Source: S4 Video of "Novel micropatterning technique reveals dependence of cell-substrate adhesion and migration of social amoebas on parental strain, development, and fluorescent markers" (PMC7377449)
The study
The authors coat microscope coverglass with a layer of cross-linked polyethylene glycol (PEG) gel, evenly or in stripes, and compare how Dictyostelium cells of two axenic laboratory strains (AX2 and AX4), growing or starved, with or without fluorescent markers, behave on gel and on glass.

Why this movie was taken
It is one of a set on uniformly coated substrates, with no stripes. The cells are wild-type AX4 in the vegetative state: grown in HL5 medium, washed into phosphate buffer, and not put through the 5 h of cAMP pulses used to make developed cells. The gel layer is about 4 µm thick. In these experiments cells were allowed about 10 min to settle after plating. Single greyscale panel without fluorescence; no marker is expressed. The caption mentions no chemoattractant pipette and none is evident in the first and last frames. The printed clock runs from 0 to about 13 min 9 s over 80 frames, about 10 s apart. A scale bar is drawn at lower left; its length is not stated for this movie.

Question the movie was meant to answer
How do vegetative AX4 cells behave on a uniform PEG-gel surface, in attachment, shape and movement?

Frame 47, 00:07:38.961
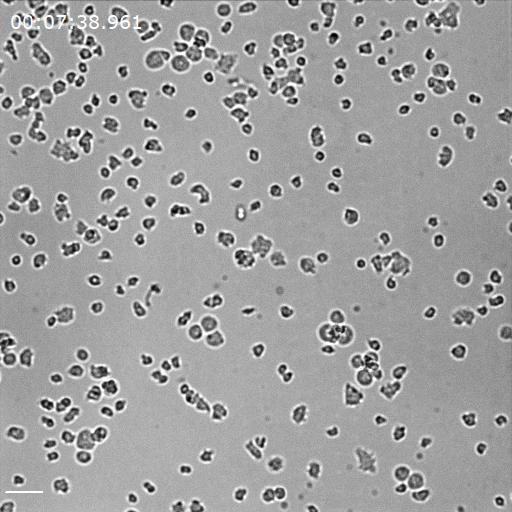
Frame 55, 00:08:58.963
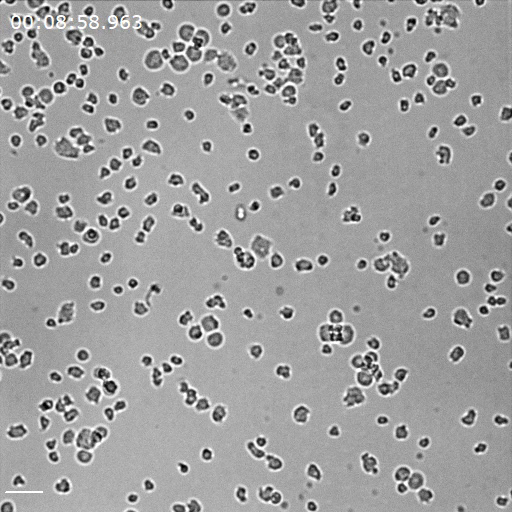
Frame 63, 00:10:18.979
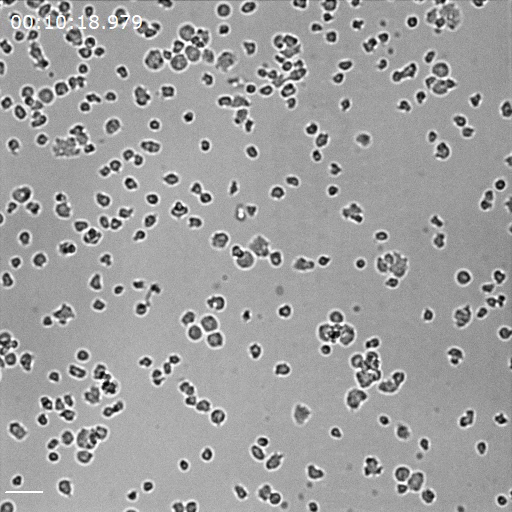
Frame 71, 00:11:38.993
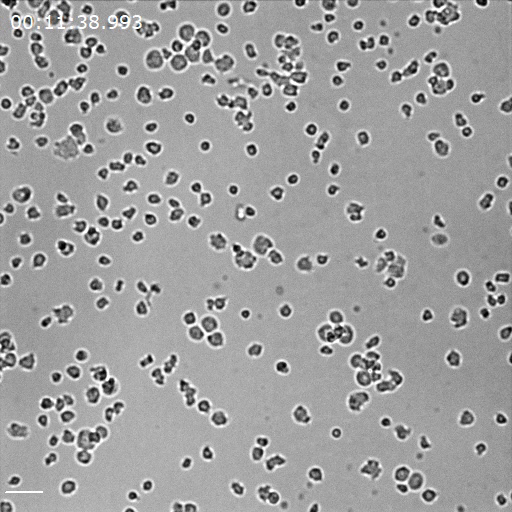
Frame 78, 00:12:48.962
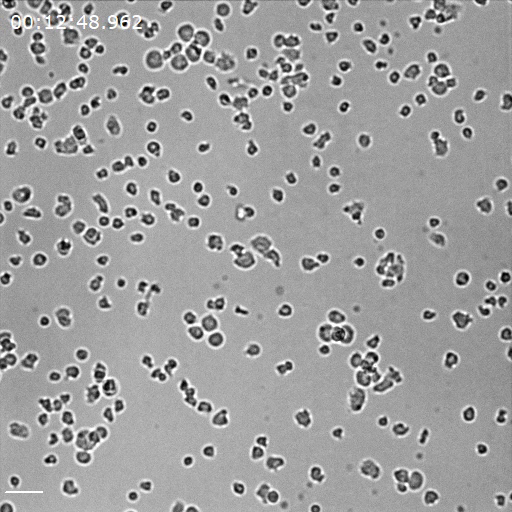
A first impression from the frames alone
A 'vacuole-filled' giant partly clears when small dark bodies at its face move to its edge: small amoebae may be riding on it. Seen: to about frame 48 this cell has a coarse, dark-and-bright interior. From about frame 50 a small dark body sits at its upper-left rim, and by frames 59-66 one or two small dark bodies lie there while the rest of the large cell looks smoother, paler and round. It stays that way to the end. Inference: some of the supposed internal vacuolation was one or two small cells lying on top, which crawled to the side. If so, small cells that barely travel on gel can move across another cell, so their motor would be working and the gel would be the limiting surface. Alternatives are release of an ingested body, a bud, or internal vacuole emptying. This also weakens the reading that all large granular cells are vacuolated or stressed.

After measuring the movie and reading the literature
Small amoeba moves off a giant cell's face
A large amoeba that looked full of dark vacuoles turns smooth when an ordinary-sized amoeba overlapping it slides to its edge, so its coarse look was probably mostly a second cell stacked on or under it.

The first reader saw correctly. A large round amoeba near the centre of S4 looks coarse and vacuole-filled for over eight minutes, then becomes smooth when a small dark body leaves its face. The dark figure is there from frame 1 and keeps changing shape and place. In frames 50-57 it stretches across the upper-left rim, part inside and part outside the outline; by frames 60-62 it is a compact two-lobed body beside the host.

The change is large for this movie. Texture inside the host falls from an SD of 45-56 to 31-36 although whole-image contrast rises. Measured alike, the fall is 25.8 for the host; none of ten comparison giants reaches it, and the next, 14.8, is a cell with a small neighbour on its edge. Comparison giants are rarely as coarse as this host was, so the coarse look goes with overlap.

The areas favour a second cell. The joint outline grows by about 72 px; a typical isolated cell measures 73 px. In frame 76 the two separate into 99 and 182 px, against 187 px for the overlapped outline in frame 48, though other single-frame splits are noisy.

A pair of giants near (336,333) gives independent support: dark bodies lie over both and later straddle the crevice between them, which nothing inside one cell can do. The right giant's outer part clears by 19.6 SD at frame 19, but its texture rises again later, and the left giant shows no measured clearing. So the overlap repeats, while a lasting clearing is one event. S1 and S2 show probable overlaps, S3 none in six crops.

Seen, then, is a cell-sized body leaving a giant's face. Untested are its own motor, whether it lay above or below, and whether it shares cytoplasm with the host, from which it never fully parts. The idea that gel is the limiting surface is not supported: another rider moves 2.4 px in two minutes, like isolated cells on gel, and the focal rider's 5.9 px comes from an interval chosen for movement. The paper says vegetative AX4 gain traction on gel, and their work of adhesion there does not differ from glass.

The simplest account is a small clump rearranging after settling. The paper reports such clumps, and detached Dictyostelium aggregate on a non-adhesive coating (PMC5735089). This individual overlap is undescribed in the text read, but it is familiar behaviour, useful mainly as a caution against reading a coarse giant as vacuolated or as a single cell.

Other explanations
1. Release of an ingested cell or body (about 5%): the body leaves whole, but the host footprint does not clearly shrink, and bodies over two giants at once argue against it in the pair.
2. Bud, lobe or cytofission fragment of the host (about 7%): a dark link to the host remains to frame 80 and full separation is not seen, so shared cytoplasm cannot be excluded. Against it: a distinct dark-edged object on the face for minutes, and a joint area gain of one cell.
3. Host's own vacuoles, contact or rounding changing (about 5% as whole cause, likely as a contribution): the lower rim stays dark and bright-spotted until about frame 57, after the body is partly off. Against it as whole cause: 0 of 10 comparison giants change as much.
4. Focus or contrast artefact (under 1%): global contrast rises while host texture falls.

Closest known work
Nearest: PMC5735089 (opened, passages): on non-adhesive Lipidure coating Dictyostelium stick to each other and form multicellular aggregates in 1-2 h; detached cells extend pseudopods but cannot advance without a scaffold. Same: cell-cell attachment on a poorly adhesive surface. Differs: its subject is division; no single cell is followed across another in the passages read. Left as new: one followed event of a vegetative AX4 cell moving off a giant's face on PEG gel, with the giant clearing.
PMC7377449 (source, opened): clumps at settling and AX4 cell-cell adhesion; no individual overlaps.
PMC3916393 (opened, passages): no adhesion or migration on commercial PEG; surface alters cell-cell versus cell-surface contact in streams of starving cells.
PMC7213982 (abstract, and a keyword search of the text with no match): contact-following locomotion.
PMC12824319 (abstract only): engineered giant Dictyostelium.

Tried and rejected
Automatic tracking of riders on the host: the centroid jumps between dark lobes, so speeds are weak evidence; the pair's track was discarded. Full 7 px circles on the pair did not isolate clearing; outer 5 px circles did for the right giant, not the left. The claim in my first draft that several giants alternate between granular and smooth without riders was too strong: nine of ten comparison cells rarely become as coarse as the focal host. First isolated-cell run crashed at the image edge, redone with padding. Watershed of host and rider too variable except where the threshold itself splits them (frame 76). Eight literature searches found no report of single vegetative cells crossing another's face on gel; they cover titles and abstracts only.

